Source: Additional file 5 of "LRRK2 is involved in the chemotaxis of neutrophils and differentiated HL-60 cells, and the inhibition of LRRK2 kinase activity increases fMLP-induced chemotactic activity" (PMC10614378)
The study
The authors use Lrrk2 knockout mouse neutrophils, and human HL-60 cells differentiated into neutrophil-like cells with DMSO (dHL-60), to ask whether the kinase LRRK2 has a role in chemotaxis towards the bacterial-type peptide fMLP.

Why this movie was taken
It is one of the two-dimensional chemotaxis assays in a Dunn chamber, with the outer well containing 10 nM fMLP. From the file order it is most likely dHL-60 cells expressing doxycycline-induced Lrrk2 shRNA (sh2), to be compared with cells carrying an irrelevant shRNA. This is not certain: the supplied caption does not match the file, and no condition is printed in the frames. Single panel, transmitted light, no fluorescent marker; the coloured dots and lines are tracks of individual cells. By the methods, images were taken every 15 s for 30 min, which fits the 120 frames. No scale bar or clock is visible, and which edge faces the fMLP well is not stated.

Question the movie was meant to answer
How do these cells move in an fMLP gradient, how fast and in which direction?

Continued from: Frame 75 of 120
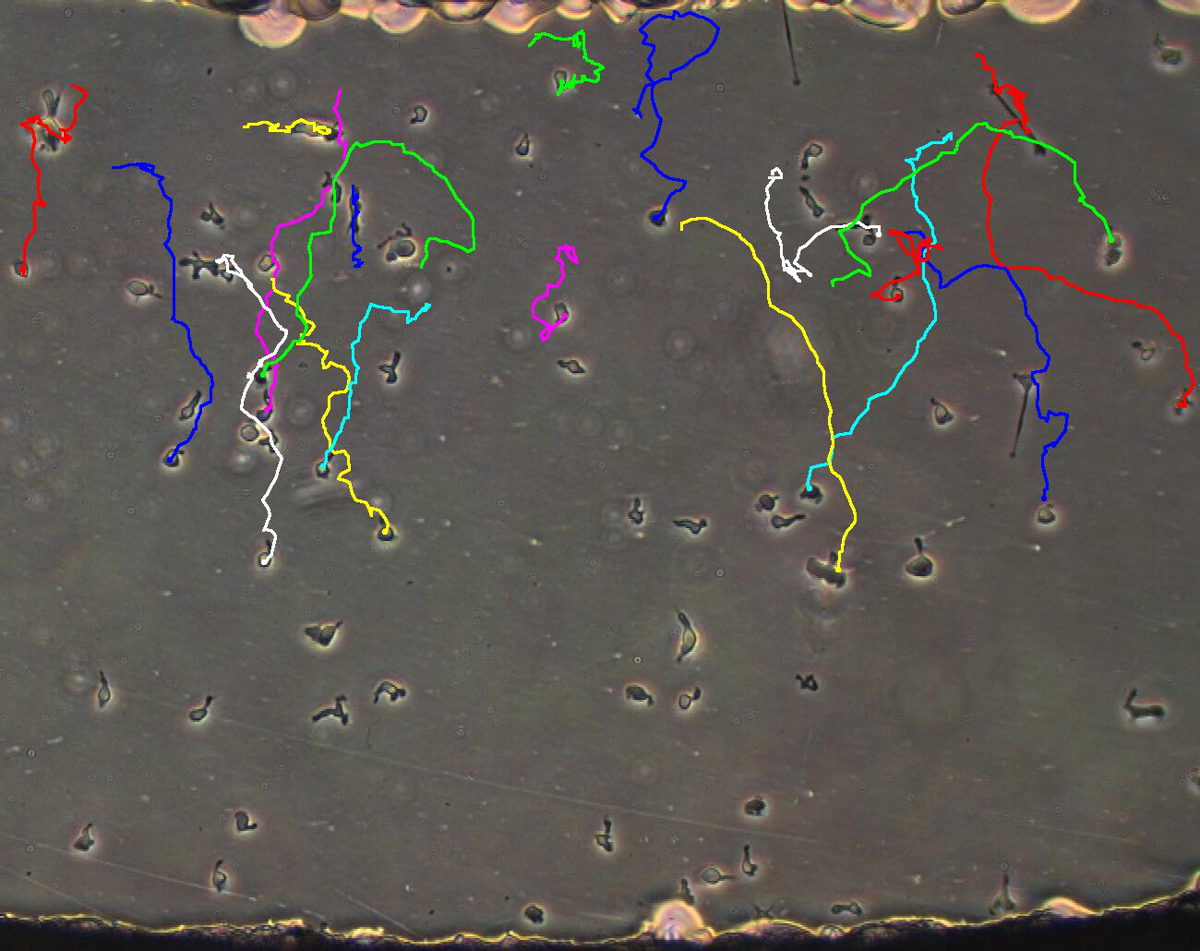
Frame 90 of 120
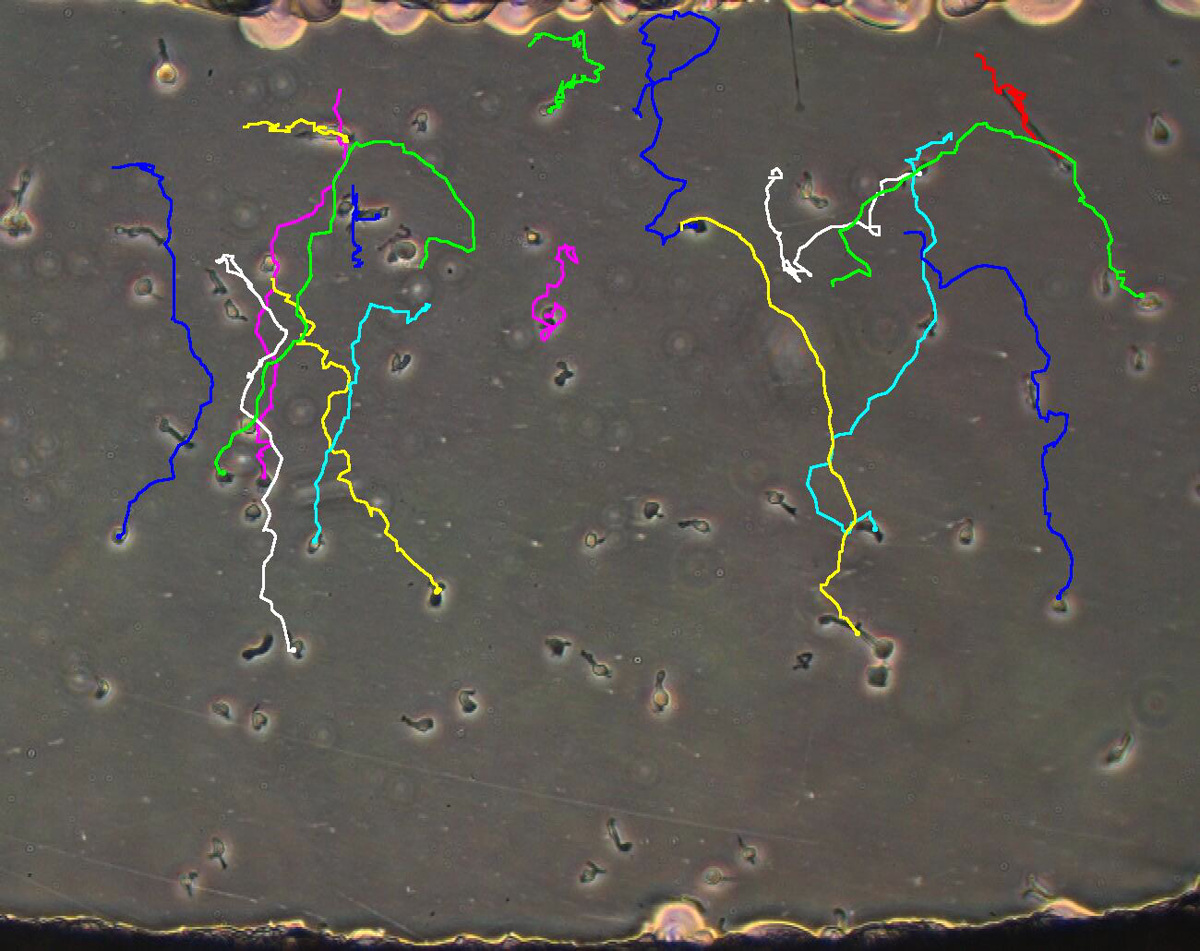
The cells continue net travel toward the lower well: over 225 s, the tracked descenders of the left group advance about three to five body lengths, at much the same pace as before. A tailed cell emerges from the upper edge and walks down body first. The cell that had jumped toward the upper well shifts about two body lengths farther, then probably the same cell crawls back down past the dense group, so it survived its displacement. Near mid-bridge, a small crumpled, loose body is swept suddenly toward the upper well twice and drifts back in between, while attached cells keep descending and the spherical cell stays fixed, so net flow toward the lower well cannot explain their travel. Steering remains uneven: one tracked cell on the right climbs, another descends and then turns along the bridge, and a third, mid-bridge, loops almost in place.

Where the bias is weaker, protrusion changes direction without much travel. In the dense group, a nearly stationary tracked cell, stretched across the bridge, puts out a broad sideways front, probably as a new Rac-driven front overrules the old axis. Untracked cells to its left draw out into rods along the bridge, and one then shortens, probably by myosin-driven retraction. A lobed body nearby separates into distinct cells, probably a contact releasing.

The former three-armed cell finally loses its long lower strand, leaving a short body near the junction, as expected if the far adhesion gave way and the slack was gathered.

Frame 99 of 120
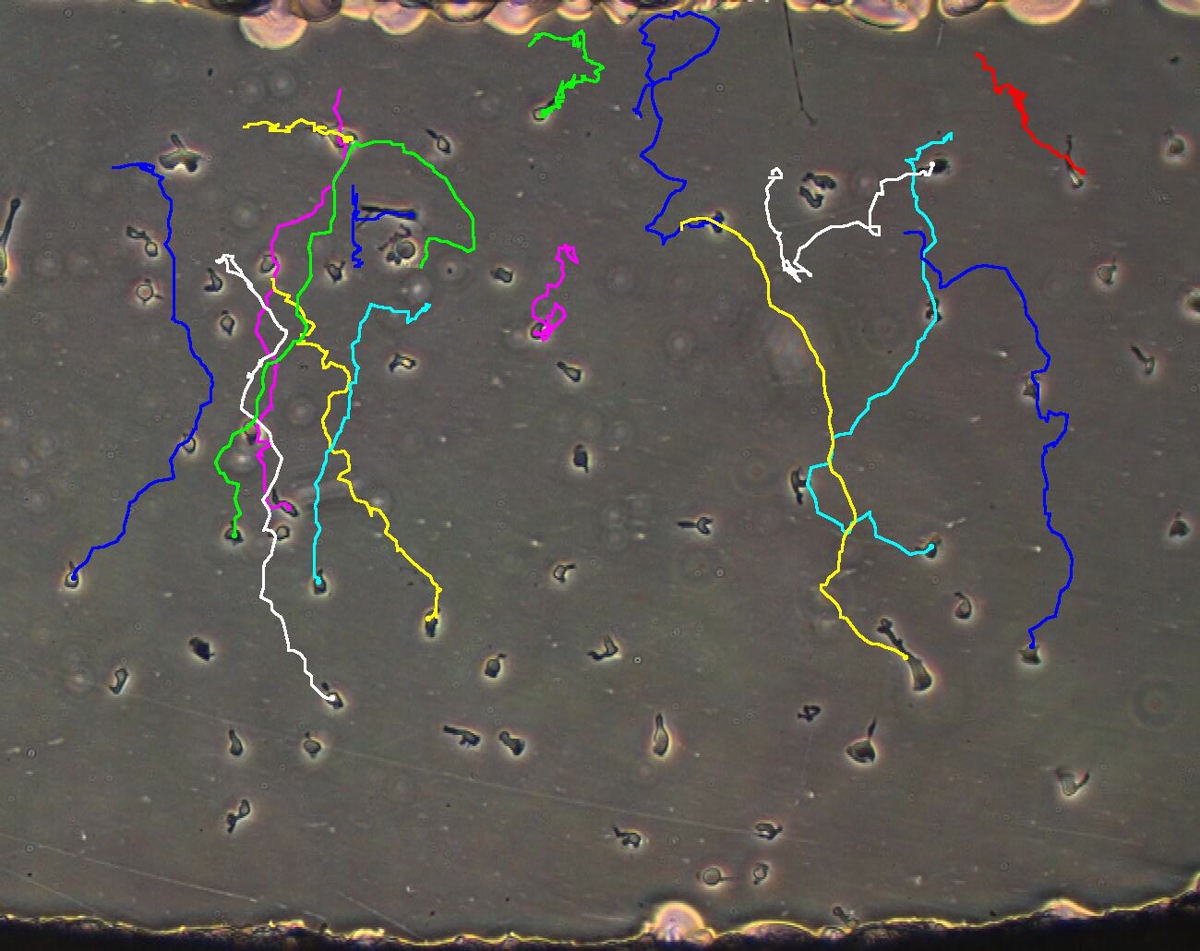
The cells still descend on average, but more obliquely: over 135 s most tracked descenders gain only about one to two body lengths toward the lower well, slightly slower than before. Headings fan out both ways, and one right-hand cell runs along the bridge out of view. This suits a biased but noisy compass. The spherical cell stays fixed and the recent right-hand climber stalls.

The tailed cell from the upper edge walks body-first, then, within the last 30 s, flattens into a broad, lobed front as its tail shortens, probably Rac-driven spreading with rear retraction. The tracked straight cell near the upper right also gathers its length into a compact leading body with a thin tail.

In the dense group, the tracked cell that put out a sideways front draws it out into a rod along the bridge, so its axis has turned nearly 90° with little travel. A walking cell that had come alongside leaves it toward the lower well. Two nearby cells meet and part within about 90 s, and a lower cell leaves its partner and descends alone, so contact does not abolish motility here.

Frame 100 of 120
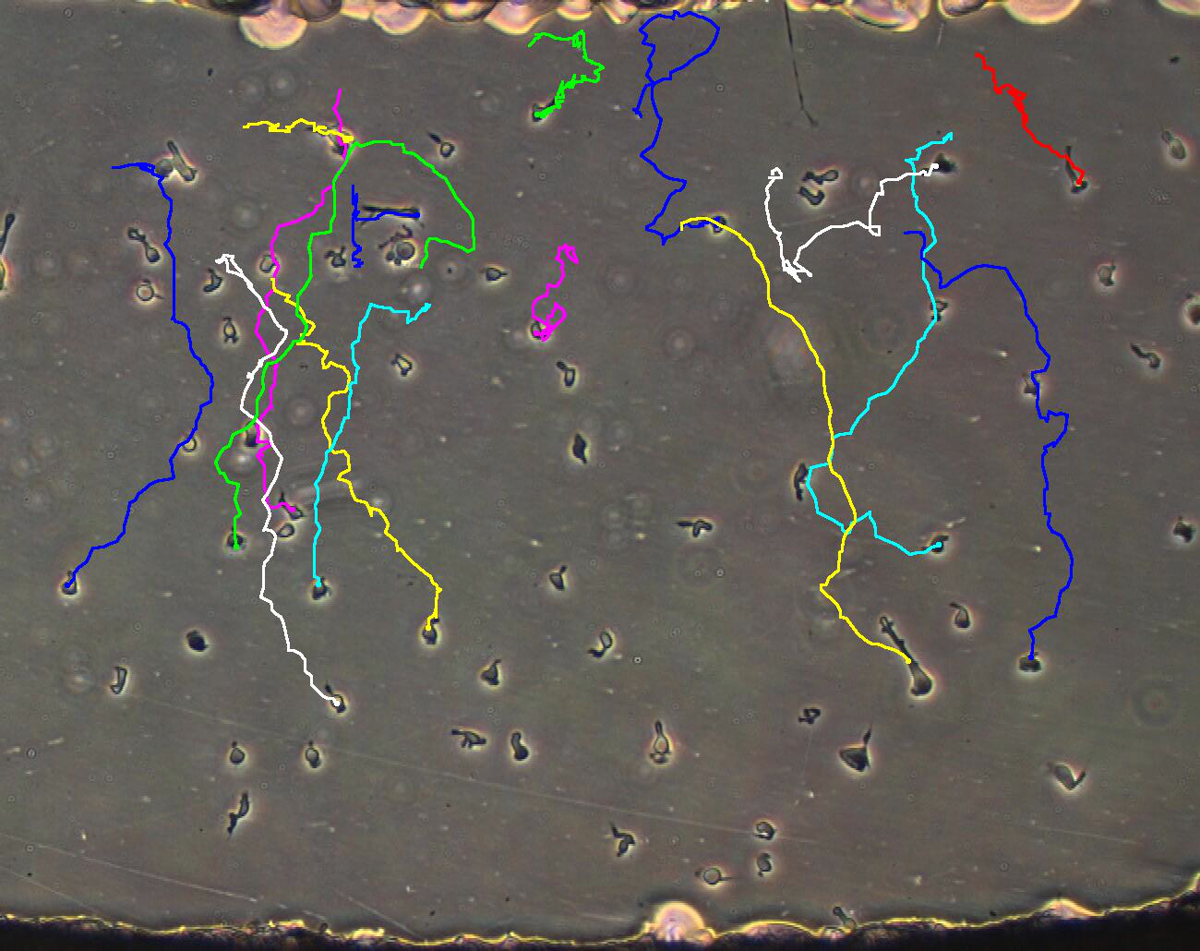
The cells keep their slight bias toward the lower well, and most of the work in these 15 s goes into reshaping fronts. Most tracked descenders gain only a fraction of a body length, and the tracked cell near the upper right bends from an oblique course to nearly straight down. One right-hand tracked cell instead runs along the bridge and slightly upward, so steering is still noisy. The spherical cell does not move.

Near the lower well, an untracked tailed cell gathers its tail into a rounder body, while a right-hand neighbour broadens its base into a triangle. Probably myosin II is drawing in the rear of the first, and Rac-driven actin is spreading the front of the second. In the left group, a compact cell puts out two short prongs toward the lower well, possibly fronts about to compete.

The spread cell at the upper left narrows into a diagonal, lobed body, so its broad front was short-lived. The rod along the bridge holds its length.

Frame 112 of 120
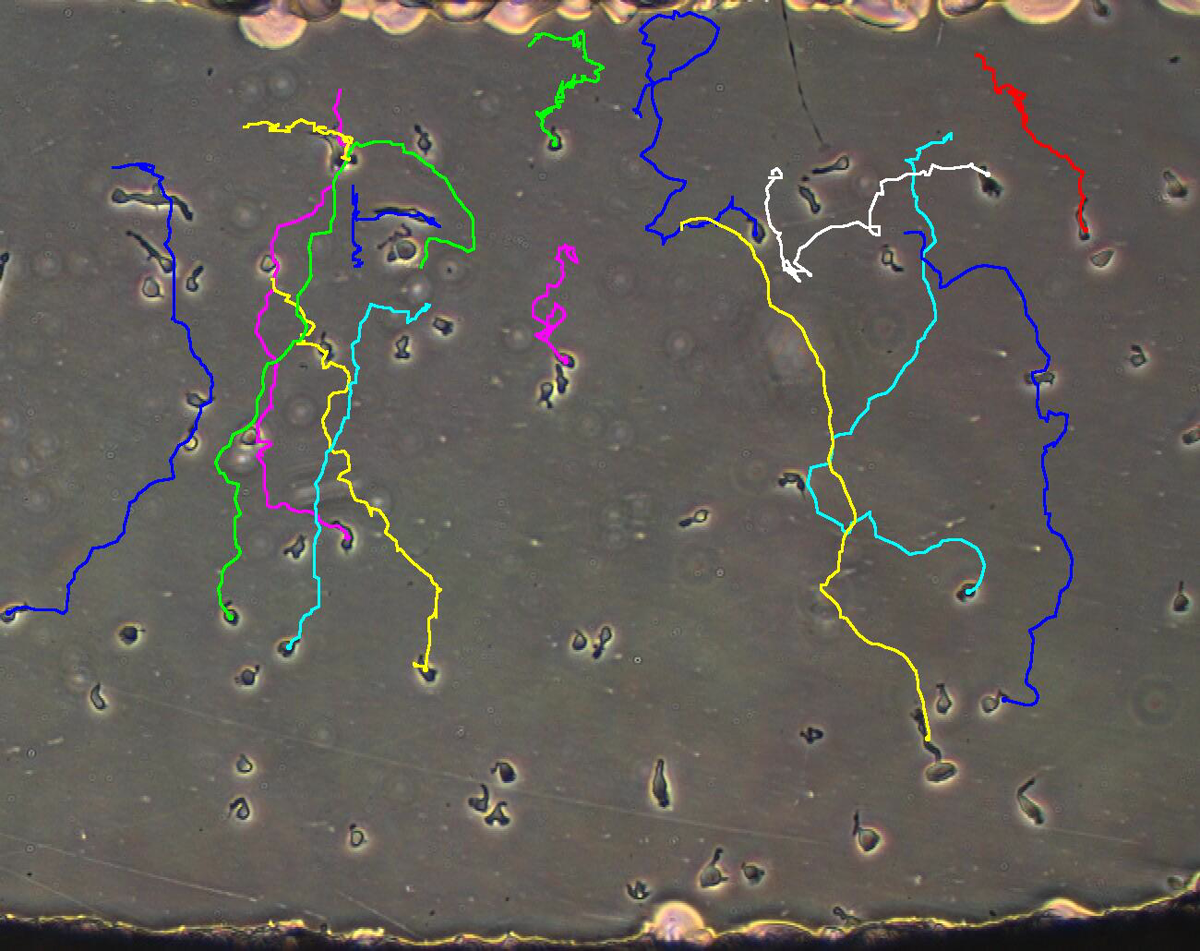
The cells keep gaining ground toward the lower well over these 180 s, but with lateral detours. Most tracked descenders advance about one to three body lengths. The right-hand cell that had run along the bridge curves round and descends. Against this, a left-hand descender turns along the bridge to the edge of view, and another hooks sideways near its end. This still fits repeated, weakly biased re-steering; the spherical cell stays fixed.

The tracked, long-tailed cell on the right advances its rounded body while the tail tip lags and the length stretches, then the tail end catches up within about the last minute. One reading is a Rac-driven front pulling ahead until rear adhesions yield to myosin II tension. The dark, beaded tail behind a narrow neck could equally be a second cell following the first.

At the upper left, the recently narrowed cell draws out along the bridge into a rod about three body lengths long, and a neighbour also elongates. Neither travels far, as expected if protrusion outpaces rear release. The tracked rod in the dense group bows and creeps sideways.

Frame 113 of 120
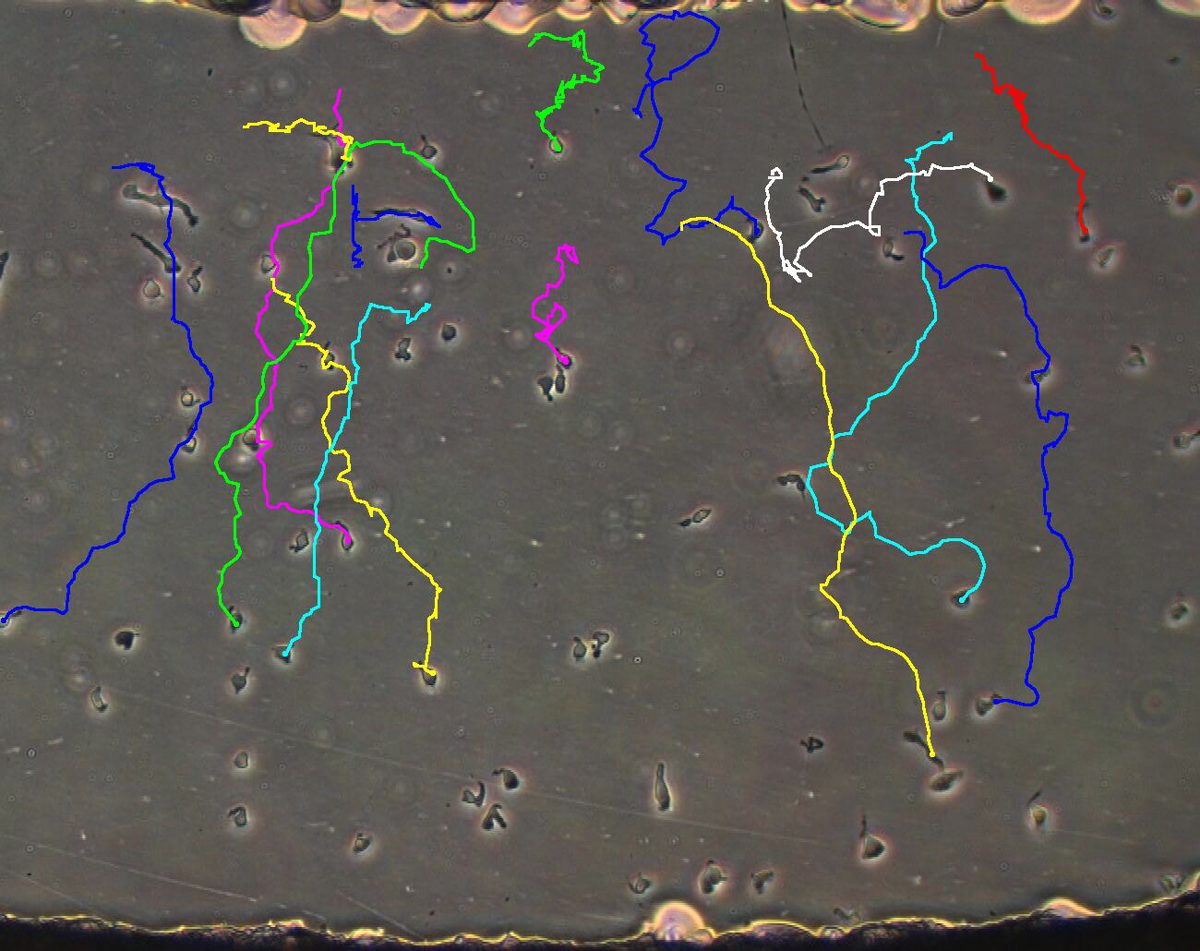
The cells are mainly bringing their rears up behind fronts that already point toward the lower well. In the tracked, long-tailed cell on the right, the tail end moves down more than the leading body, so the whole cell shortens, and the tail end thickens into a dark lobe. Probably rear adhesions have yielded and myosin II is gathering the slack. The lobe and thin neck leave open that this is two touching cells.

Near the lower well, a bent, drawn-out cell on the right collects most of its length into a compact body with a thin tail. Its left-hand neighbour instead advances and broadens its front into a triangle while its tail tip hardly moves, so protrusion is ahead of retraction there.

Most tracked descenders gain only a fraction of a body length, and the right-hand cell that hooked sideways keeps running along the bridge. The rod at the upper left shortens slightly at its outer end. The spherical cell stays fixed.

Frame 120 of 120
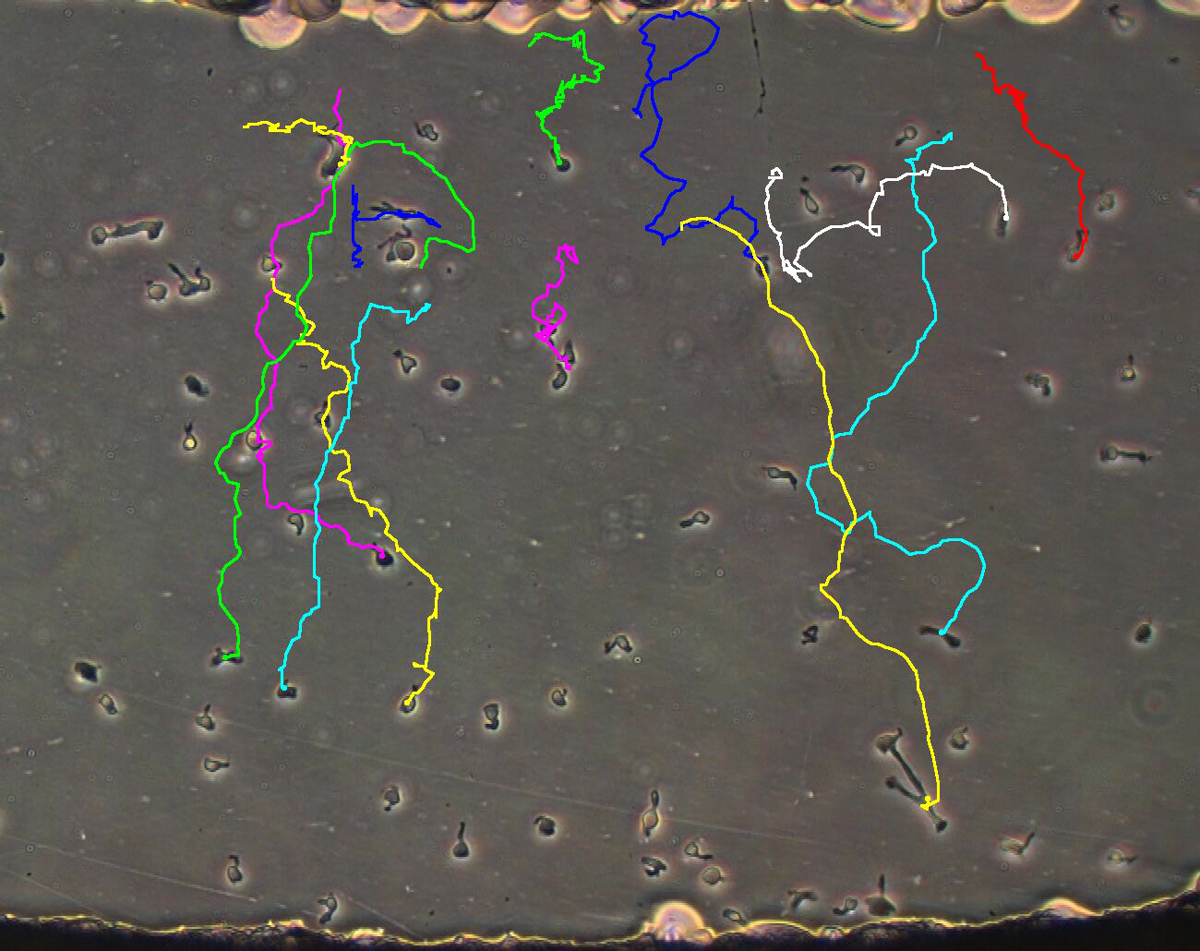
The cells end as they have travelled for most of the movie, stepping toward the lower well with repeated small corrections. Over 105 s most tracked descenders gain about one to two body lengths. The right-hand cell that had hooked along the bridge turns down again before its track ends, and another, at the upper right, bends from sideways to straight down. A left-hand tracked cell still moves mainly along the bridge, and the spherical cell stays fixed. This fits a noisy Rac-driven front, most likely biased by fMLP in the lower well, but LRRK2's contribution cannot be judged without the control.

The tracked long-tailed "cell" now looks like at least two cells: within about 60 s it becomes two rods meeting at an acute angle, while a neighbour joins the upper end. Its earlier lagging tail may therefore have been a follower rather than an unreleased rear. At the upper left, the bent rod straightens and the cell below gathers into a compact, two-pronged body, probably by myosin-driven retraction.

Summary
Neutrophil-like cells, probably dHL-60, crawl by repeatedly choosing a front and releasing a rear. From other work, Rac and PI3K signals sustain the actin-rich front (PMC10553818), while RhoA and myosin II retract the tail (PMC3808352). None of these molecules is labelled here.

For the first minute cells reshaped more than they travelled. A bias toward the lower well then appeared first beside that well: between about 1 and 2.5 min (frames 5-10) roughly ten of eleven movers in the nearest third stepped toward it, and most in the middle third did. Near the upper well, where all tracked cells start, headings stayed mixed until about 6.5 min (frames 20-28). By 10 min 30 s (frame 43) the bias had become net travel there too, with some misdirected cells curving round. Nearly all tracked movers descended between about 14 and 17.5 min (frames 56-71). Headings later fanned out again, but the average stayed downward until 29 min 45 s. Fixed cells among the walkers, and a loose body swept toward the upper well (frames 75-76, 88-89), argue against flow as the cause.

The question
Largely answered for this field. Most moving cells crawl toward the lower well by curved, noisy paths. The farthest-travelled track averages roughly 10-13 µm/min net if a compact body is 10-12 µm, or about 23 if the bridge is the nominal 1 mm; others manage much less, and some hardly move. DMSO-differentiated HL-60 cells in fMLP channels averaged about 7 µm/min and reached 24 (PMC7804120).

This suits chemotaxis if fMLP lies below, but the source is unmarked. Tracked cells start near the upper well, which leaves more room to descend, and ended tracks disappear; untracked cells descending too supports a real bias. In the companion movies, tracked cells likewise start by the upper edge and mostly descend. Cells in this field descend at least as consistently as in the field that is probably the irrelevant-shRNA control (about 88% against 77% of travelling stretches). With uncertain labels and one field each, this neither shows nor excludes an LRRK2 effect.

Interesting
1. The bias appeared beside the lower well first and reached the upper well minutes later. A gradient still spreading from that well would do this, but so would steering that is more reliable where fMLP is higher. I am fairly sure of the pattern in this movie; the companion fields did not show it as clearly. A fluorescent tracer of fMLP's diffusion, alongside a Rac or PIP3 reporter, would separate the two.

2. The three-armed cell stretched under apparent tension, lost one arm (by frame 43), recoiled (by frame 71) and lost its lower strand (by frame 90), suggesting poor rear release. In other work, neutrophils with weak RhoA-myosin contraction keep long, anchored tails (PMC3808352). Long, drawn-out cells also occur in the companion movies, so a link to LRRK2 is doubtful. Traction-force and integrin imaging, with myosin inhibition, in control and knockdown cells would test it.

3. Some cells became rods along the bridge with little travel (upper left and the dense group, frames 82-120). One clearly grew from a sideways front that replaced its old axis; others could be stuck rears or touching cells, as one "long-tailed cell" proved to be at least two. Mixed membrane dyes with actin and myosin reporters would resolve this, and rod frequency should be compared with controls.

